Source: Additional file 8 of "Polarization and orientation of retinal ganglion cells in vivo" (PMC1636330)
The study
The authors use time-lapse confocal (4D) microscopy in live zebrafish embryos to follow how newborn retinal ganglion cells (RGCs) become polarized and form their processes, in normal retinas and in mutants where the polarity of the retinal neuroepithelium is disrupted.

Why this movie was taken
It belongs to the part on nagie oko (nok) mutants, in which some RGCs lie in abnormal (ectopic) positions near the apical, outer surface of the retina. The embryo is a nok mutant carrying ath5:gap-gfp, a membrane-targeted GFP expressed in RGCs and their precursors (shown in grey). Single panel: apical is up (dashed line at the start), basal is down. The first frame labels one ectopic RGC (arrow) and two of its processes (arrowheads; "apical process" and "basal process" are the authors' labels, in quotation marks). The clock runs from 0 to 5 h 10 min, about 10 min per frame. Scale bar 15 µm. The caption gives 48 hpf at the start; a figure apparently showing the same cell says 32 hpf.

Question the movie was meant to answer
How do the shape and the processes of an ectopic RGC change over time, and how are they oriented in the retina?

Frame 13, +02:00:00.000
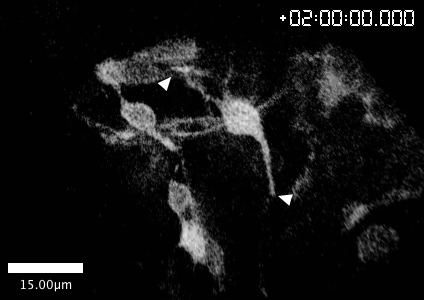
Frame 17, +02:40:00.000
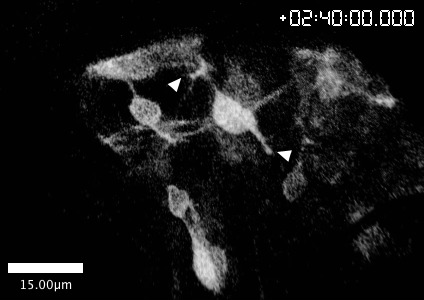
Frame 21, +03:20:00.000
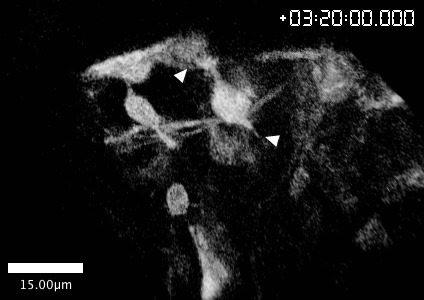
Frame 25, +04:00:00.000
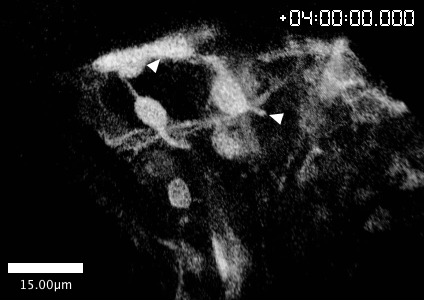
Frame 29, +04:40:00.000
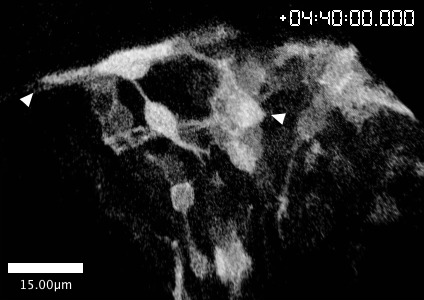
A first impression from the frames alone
The long process on the apical surface may belong to the flattened apical cell, not to the ectopic RGC. Seen: diffuse apical cells sharpen into a tangential, tapering body from about frames 11-13 and later carry a soma-like bulge. From frame 27 the long process continues directly from the outer taper of that body. The authors' arrowhead jumps about 15 µm between frames 26 and 27, from inside the labelled mass to this taper, and no separate RGC fibre can be followed through the mass. Inference: an apical neuron may have turned tangential and grown its own axon, or the RGC axon may have fasciculated on it. Either would change the reading of the movie: the first removes the only direct evidence that this RGC made a long inverted axon, the second suggests a pioneer-follower relationship.

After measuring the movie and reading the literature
Whose axon is it on the eye surface?
In this one film of a mutant fish retina, the long fibre credited to a misplaced nerve cell grows straight out of a flattened neighbour, so the film alone cannot show which cell made it, although a figure in the paper shows the credited cell with a shorter axon on the same surface.

In nagie oko retinas some ganglion cells lie near the outer surface and send axons along it. This movie is offered as one such cell, retracting a basally directed process while a neurite 'from the same cell' extends on the surface. Does the long neurite come from that cell? The deciding test, following it slice by slice, cannot be run on a projection, and there is one event only.

What is seen holds up. Beside the marked cell, diffuse apical label sharpens from frames 11-13 into a flattened body with a tapered outer end. Its edge barely moves until frame 27; the process then grows directly from the taper at about 20 um/h. The authors' arrowhead advances 5 um in 50 minutes, then 15 um in 10, while the image shifts less than 1 um. The RGC's thin arc can be followed to the right end of the body and no further.

Faint extensions already leave the taper in 6 of 6 frames from 22 to 27, and intermittently from frame 17. They stand above parallel lines and above the halo over the body's rim. In frames 18-22 the RGC's visible tip was near its neck, about 25 um away. The simplest inference is that the taper explores by itself; an unseen thin RGC filopodium is not excluded.

Much speaks against. Figure 7j shows this RGC from another angle, with a continuous green line about 15 um along the surface at 5:10. So it probably does have an inverted axon, and the first reader's idea that the only evidence disappears is wrong. The line is coloured in and cropped; if foreshortening is small, 15 um would end inside the labelled mass in the movie, so the longer stretch stays unassigned. Brightening of the mass in frames 22-25 could be the RGC tip passing through, and calibres of arc and process overlap. A third cell's stalk also enters the body.

I put the flattened cell at 45%, the RGC at 40% and a third cell at 15%. Following of one axon by another is untested.

Little is new. The paper already shows outer-surface fascicles (7d) and two neighbouring ectopic cells whose neurites become indistinguishable (10f). Its general claim rests on 29 ectopic cells, backfills and a clearer mosaic cell, and an axon from the flattened cell would be one more case. What changes is small: after frame 26 the arrowhead should not be used to time or measure this RGC's axon. Single z-slices of frames 17-29 would settle it.

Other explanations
Rival 1, about 40%: the process is the RGC's axon passing the apical cell in projection (the paper's reading). For: Figure 7j; the cone-like tip at the neck in frames 18-22; label rises at x 170-185 at frame 22 and x 150-160 at frame 25, as a tip moving outward would produce; the shaft behind the process's swollen tip is arc-like (about 100, about 1 um). Against: x 150-190 rises almost together at frame 25 and the bright area jumps from 27.5 to 58.7 um2, so no clean front is resolved, and an apical cell was already there from frame 1; reaching the taper by frame 27 would need about 30 px per frame, against about 10 before and 16 after; taper extensions start at frames 17-22.
Rival 2, about 15%: a third cell. A bipolar cell below sends a stalk into the body from frames 11-13 to the end, so its apical foot could be the taper. Against: in late frames the stalk meets the bulge, not the taper; projection overlap is possible.
A pioneer-follower relation is compatible with the best reading and with rival 1 but is untested. Drift or splice is excluded for the arrowhead step; halo is excluded for the faint extensions.

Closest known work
PMC1636330 (source, opened) is the nearest. Same: ectopic nok RGCs make outer-surface axons, some in fascicles (7d), and two neighbouring ectopic cells can have neurites that join and cannot be told apart (10f). Differs: it assigns this process to the marked RGC; 10f is nok cells in a wild-type host, both cells followed. Left as new: only the doubt about ownership, and the timing, in this one movie.
PMC3087191 (opened, passages): Laminin contact orients RGC axon emergence and axons fasciculate on Laminin beads. It does not address ownership or flattened apical neighbours.
PMC2278142 (search abstract only): axon-axon interactions and surrounding tissue guide nucMLF axons; different neurons.
No re-analysis of this movie was found in five searches.

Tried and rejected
Kymograph for a growth-cone front crossing the mass: staggered rises at frames 20-25 but no clean front. Calibre and brightness matching, repeated with arrowheads masked: overlap, indecisive. Halo as the cause of the faint extensions: rejected. Drift or splice for the arrowhead jump: rejected. The first reader's view that this process is the only direct evidence of this RGC's inverted axon: rejected because of Figure 7j. Other movies as controls: no comparable cell pair.

